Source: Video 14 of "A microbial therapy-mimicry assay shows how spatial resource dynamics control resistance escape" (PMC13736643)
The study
The authors grow colonies from single engineered budding yeast cells (strain yNA16) on agar. Cells divide at 30 °C (no treatment) but are thermosensitive at 35 °C (treatment). A random, irreversible recombinase switch makes some cells thermoresistant and changes their fluorescence. The authors test how treatment timing affects both cell types.

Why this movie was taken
It is an example colony from the comparison of treatment schedules. The caption says continuous treatment, but it repeats the caption of Video 13; the file order and the 125.5 h run suggest that this is the adaptive schedule, in which treatment is switched on and off according to measured colony growth. This is not certain. Sensitive cells are shown in blue, resistant cells in yellow (display colours). A grey outline around the frame indicates the treatment state. Single panel, fluorescence zoom microscope, one frame every 30 min; the clock (h:min) starts 24 h after seeding. Scale bar 1 mm.

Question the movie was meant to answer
How do the colony and any resistant clones in it change in size and position over time under this treatment schedule?

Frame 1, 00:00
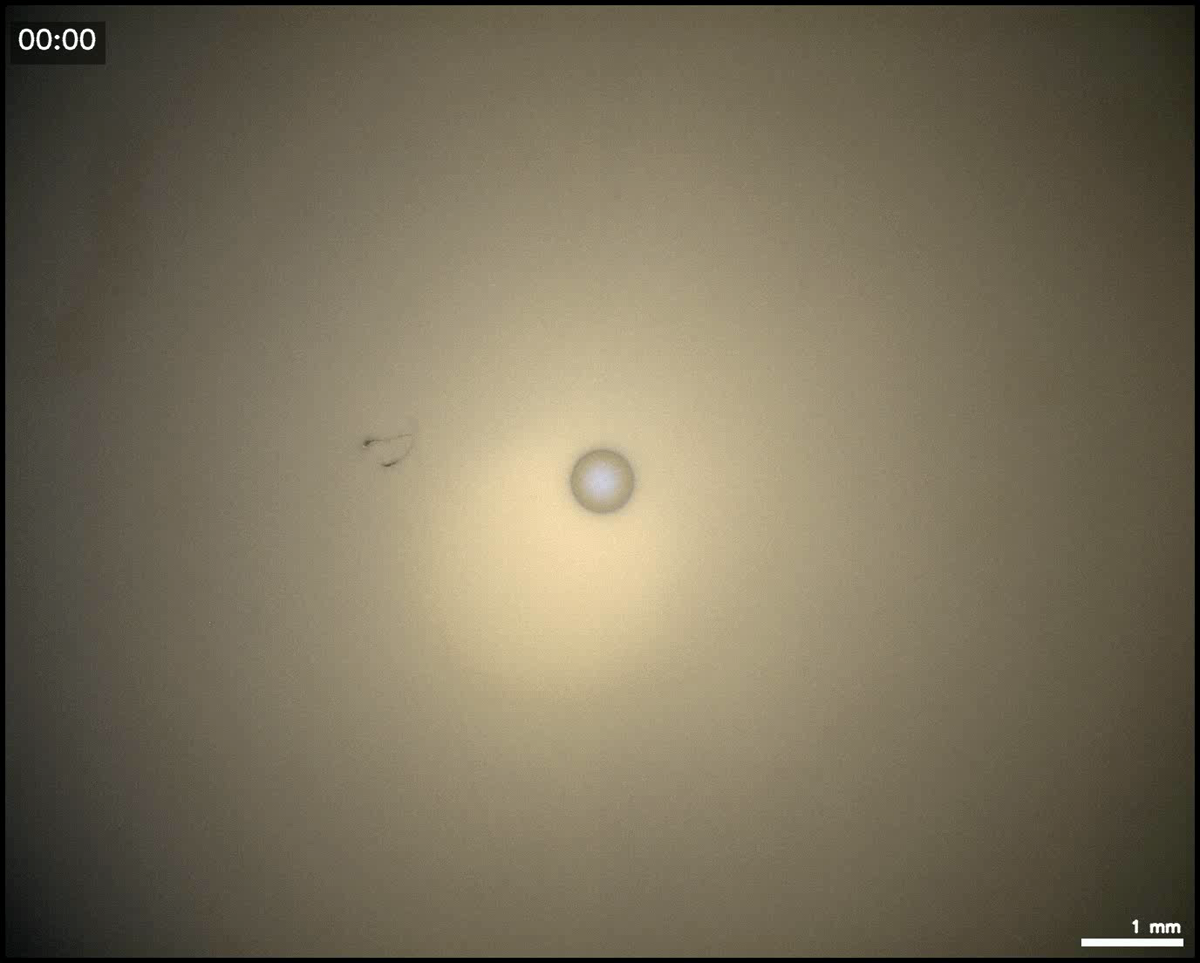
The system is a clonal population of budding yeast descended from one engineered yNA16 cell and held together on agar as a dome. Budding cells push their neighbours outward. In yeast colonies generally, cells at the rim have the best access to nutrients and free space, so they contribute most to later expansion, while crowded interior cells slow down. Each sensitive cell can divide at 30 °C but is impaired at 35 °C. At random, a recombinase can irreversibly rearrange its DNA, giving a heritable thermoresistant state with a different fluorescent reporter. Heat should therefore restrain sensitive cells, but it may also free resistant descendants from competition for space and nutrients. The experiment asks how treatment timing shifts that balance.

Now, 24 h after seeding, the founder's descendants form a compact, nearly circular colony about 0.6 mm across, as expected if growth has been similar on all sides. That probably represents tens of thousands of cells or more. The sensitive-cell reporter is strongest in the centre, where the dome is probably thickest. No resistant sector is distinguishable, though a few switched cells could be hidden by the bright agar background in the resistant channel. No grey treatment outline is evident, so the colony is probably still at the permissive temperature.

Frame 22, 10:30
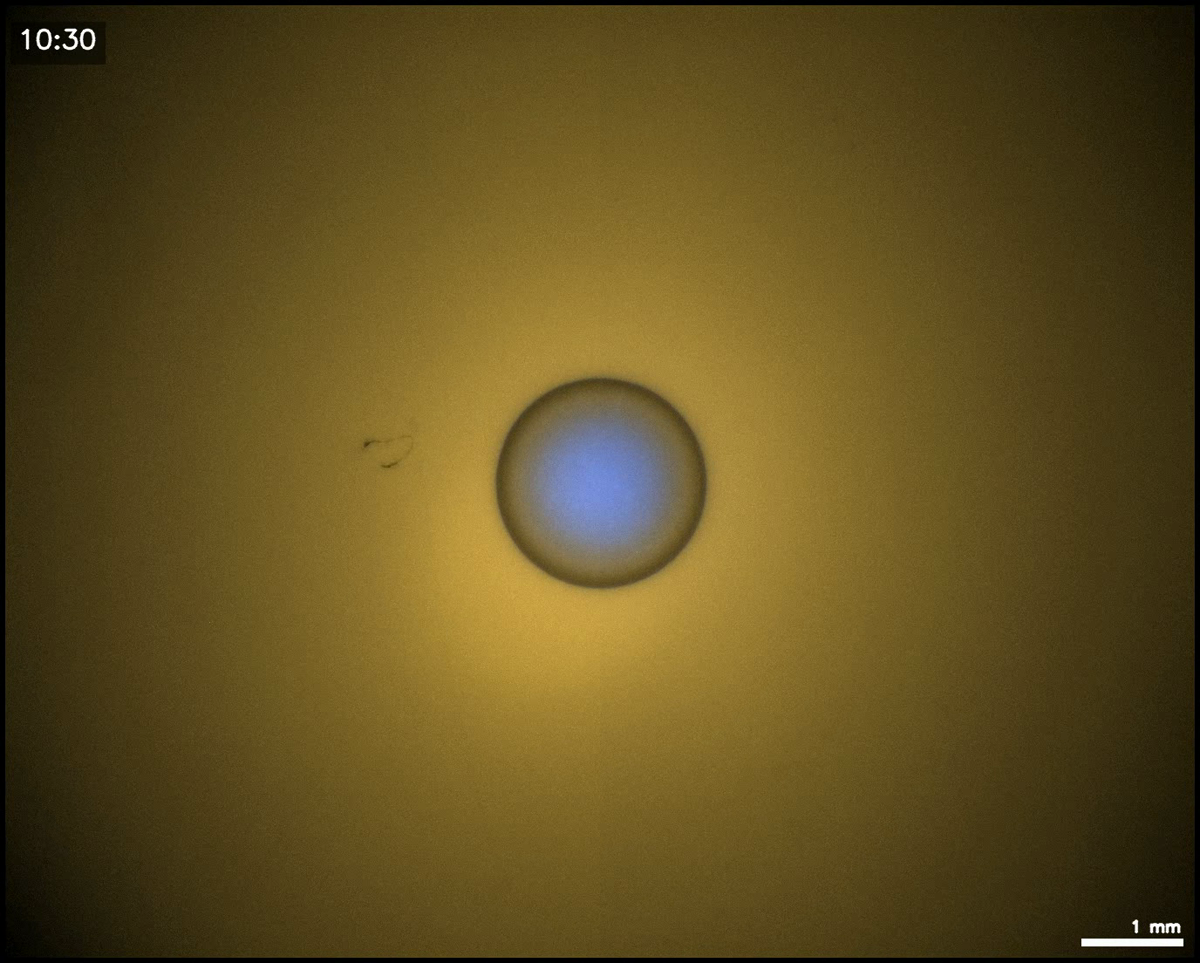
The sensitive cells are proliferating freely: over 10.5 h the colony's diameter rises from about 0.6 to 2.1 mm, roughly a tenfold gain in area. After a slightly slower first few hours, the edge advances almost steadily, at about 70 µm per hour, instead of accelerating as it would if every cell kept adding equally to outward spread. This suggests that a band of well-fed cells near the rim drives most of the expansion, while crowded inner cells probably divide more slowly or add height.

The colony stays circular, so no lineage is visibly outrunning its neighbours. The sensitive reporter shines over a broader, stronger centre, consistent with a thickening dome; display scaling may exaggerate the gain, and the dark rim is probably the sloping edge deflecting light, not cells losing the reporter. No resistant sector is visible, although small switched clones could be hidden. Steady growth without a grey outline fits the permissive 30 °C.

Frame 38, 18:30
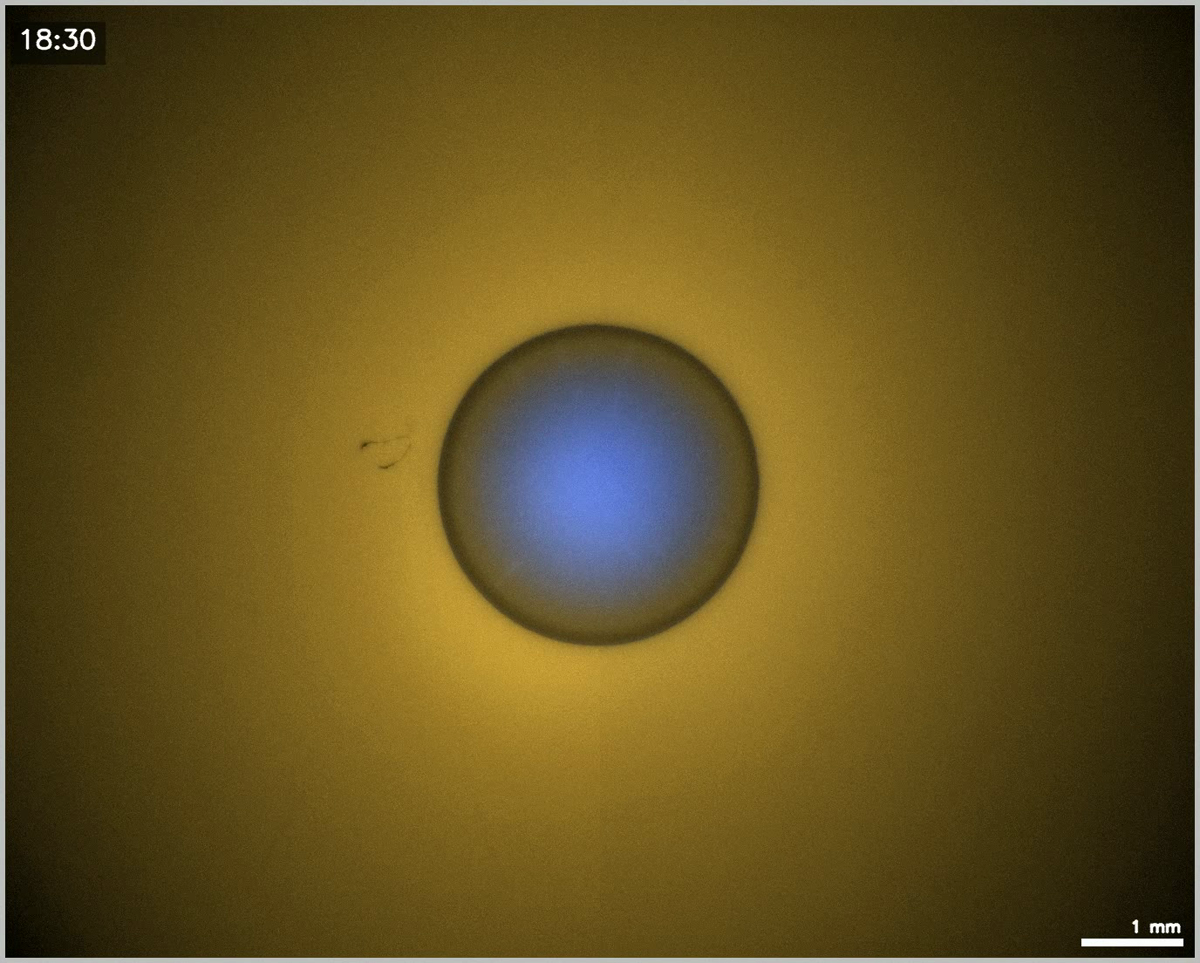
The colony has now entered treatment: the grey outline appears at 18:00, so the cells are being shifted toward 35 °C. Until then, the sensitive cells kept expanding freely. The diameter grows from about 2.1 to 3.2 mm, more than doubling the area, while the edge still advances at nearly 70 µm per hour. That constancy strengthens the case for a proliferating rim of roughly fixed width driving spread.

No clear slowing is visible yet, which is unsurprising so soon after the switch: the agar must warm, and cells probably finish cycles already under way before thermosensitivity limits division.

The sensitive reporter covers a wider area, still strongest in the probably thickest centre. The colony remains round and shows no resistant sector. Yet every division before heating offered another chance for recombination, so small resistant clones may already exist. Those at the rim should be best placed to benefit if their sensitive neighbours now slow.

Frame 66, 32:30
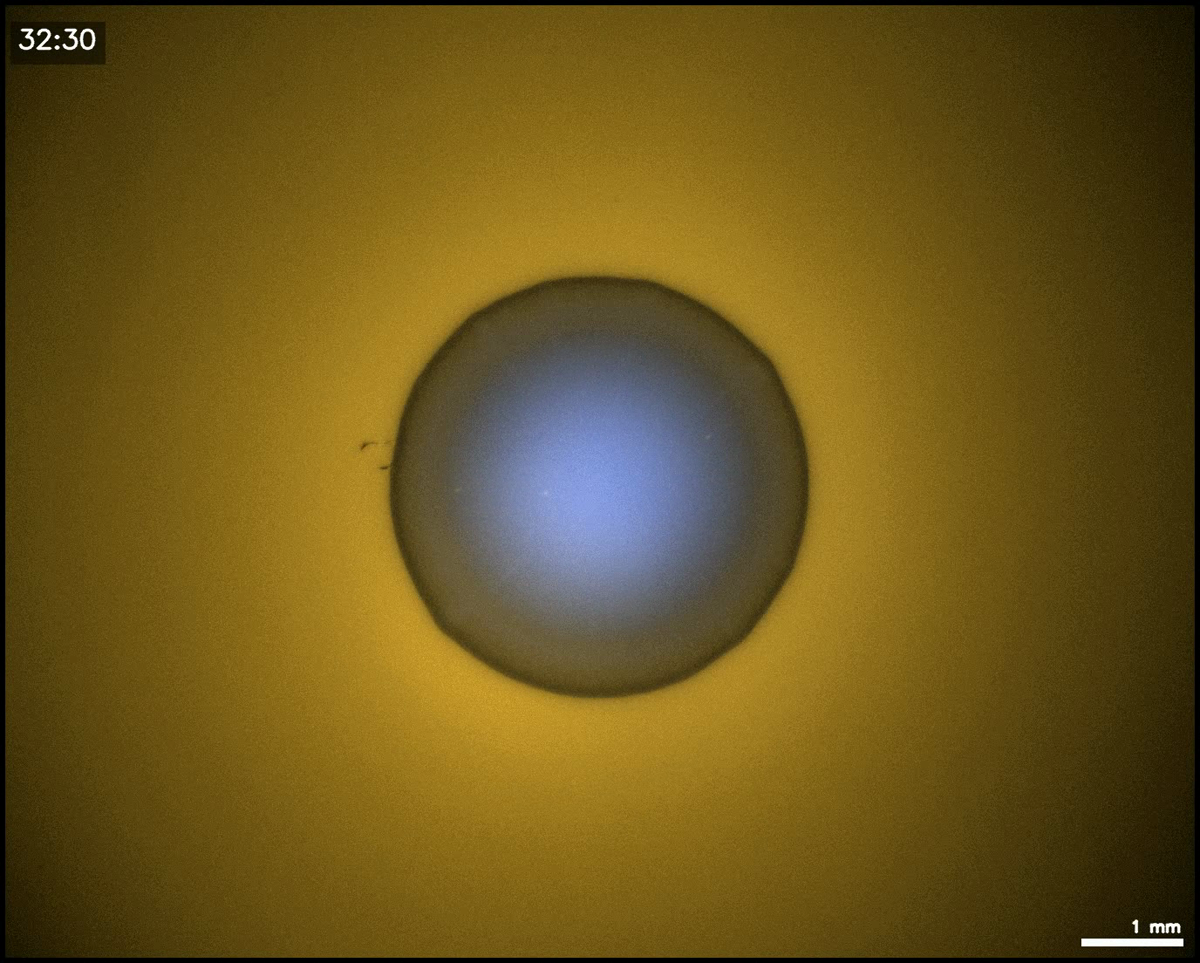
Heat has now almost halted the sensitive population, but only gradually. The edge keeps advancing at about 70 µm per hour until roughly 21:00, then slows to about 40 by 24:00, 30 by 25:30 and under 10 by 30:00, leaving a colony about 4.2 mm across. A loss over about ten hours suggests that rim cells complete a few more divisions as the thermosensitive function runs down, rather than arresting at once. Nutrient depletion is not the likely cause: the study's untreated colony, already larger, still advances at nearly 60 µm per hour at this age.

The grey outline disappears at 30:30, after 12.5 h, so treatment has just been withdrawn. This supports the adaptive schedule, with slow growth probably triggering the release.

From about 28:00 the circular margin develops shallow bulges and corners. Some rim lineages are still pushing outward, perhaps small resistant clones or simply sensitive cells arresting unevenly. No resistant sector is distinguishable there. The centre gains some resistant-channel signal and a few fixed bright specks, which could be switched cells but also autofluorescence or debris.

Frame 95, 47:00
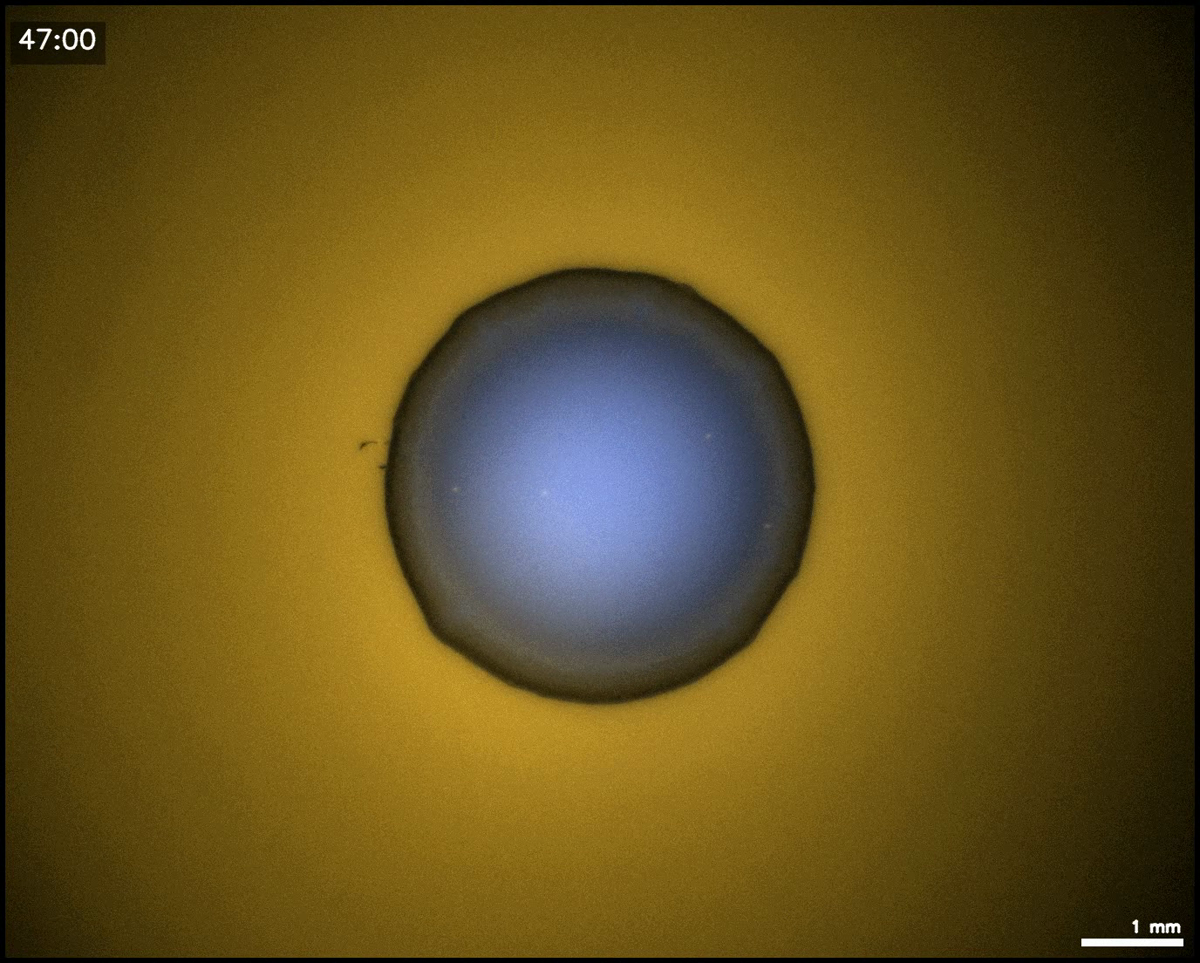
Release from heat has not yet restored outward growth. With no treatment outline for about 16.5 h, the edge advances only about 3-5 µm per hour, and the colony widens from about 4.2 to 4.3 mm. Sensitive rim cells therefore seem to have a long recovery lag: their thermosensitive function must be restored, and some may have died. Nutrient limitation is unlikely to explain this, because the study's untreated colony still expands at over 50 µm per hour at this age.

The sensitive reporter nonetheless spreads steadily into the formerly dim outer zone, leaving a narrower, darker rim. This is not a sign of recovery: a colony kept under continuous heat in the same study shows a similar spread over the same hours. Cells behind a stalled front probably accumulate reporter or thicken the colony. Resistant-channel signal in the agar changes little.

The shallow bulges persist, and by 47:00 the margin is more sharply irregular, with a small new bump. Patchy recovery of sensitive cells or hidden resistant clones could explain this; no resistant sector is distinguishable. The earlier bright specks neither move nor enlarge, which argues against rapidly expanding clones; another appears near the rim.

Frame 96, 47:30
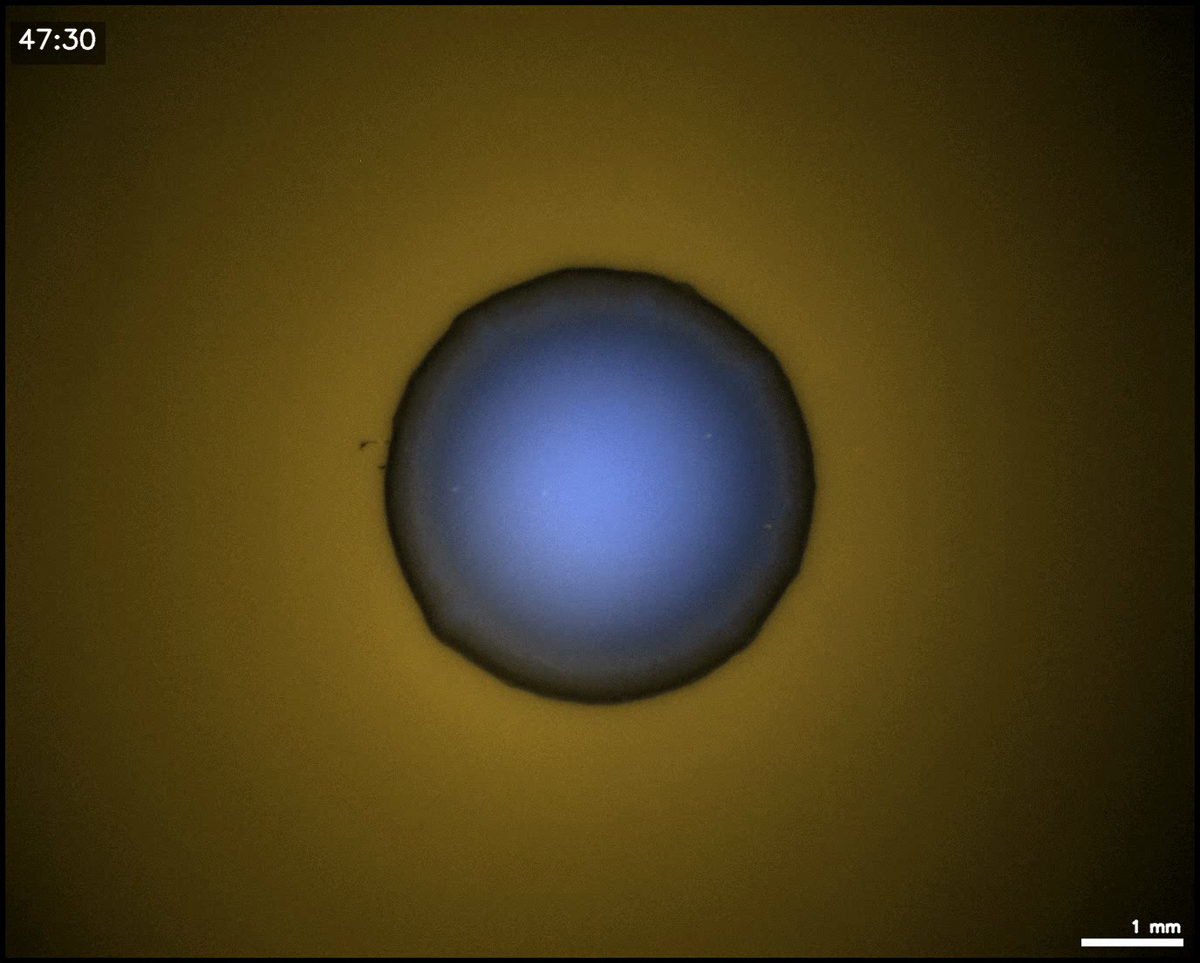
The colony shows no biological change that I can resolve in this half hour. Its diameter stays near 4.3 mm, the bulges hold their shape, and no treatment outline is present, so the rim cells still appear to be in their slow recovery from heat.

Resistant-channel signal drops abruptly by about a third, but in the agar and colony together. Cells could not lose a stable protein that fast, nor would agar lose it in step, so this is almost certainly a change in illumination or display scaling. The sensitive reporter looks purer mainly because less resistant-channel signal overlaps it.

The earlier rise in resistant-channel signal at the centre may therefore also have been background, and is weak evidence for switching. Even against the dimmer agar, no resistant sector stands out at the bulges. At the sharpest one, the sensitive reporter seems to reach slightly closer to the edge, which would fit uneven recovery of sensitive cells, though a small hidden clone remains possible.

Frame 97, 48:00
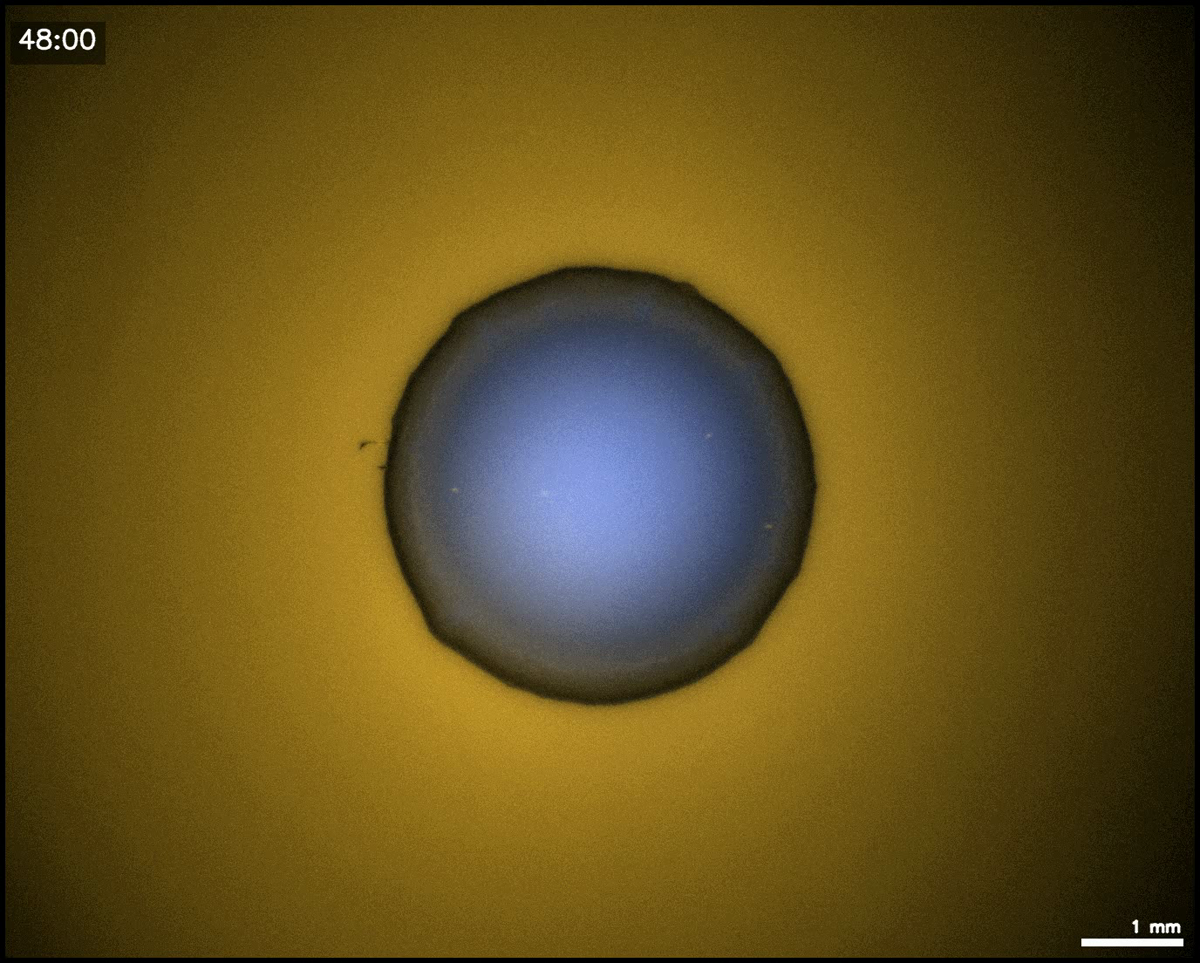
The sensitive cells are still not pushing the colony outward in any way I can resolve: its diameter stays near 4.3 mm and every bulge keeps its shape, with no treatment outline. At the pre-heat rate the edge would have moved about 35 µm in this half hour, which should be just detectable, so rim cells have not resumed rapid expansion. Slower growth or thickening could continue unseen.

Resistant-channel signal rebounds in agar and colony together, reversing the previous drop. That supports an illumination or display-scaling fluctuation rather than cells gaining or losing reporter. The centre looks paler because this background again overlaps the sensitive reporter, not because cells have switched.

The bright specks stay fixed and do not enlarge, and no resistant sector appears at the bulges. Near the sharpest bulge the sensitive reporter still reaches close to the edge, which remains compatible with uneven recovery but does not exclude a small hidden clone.

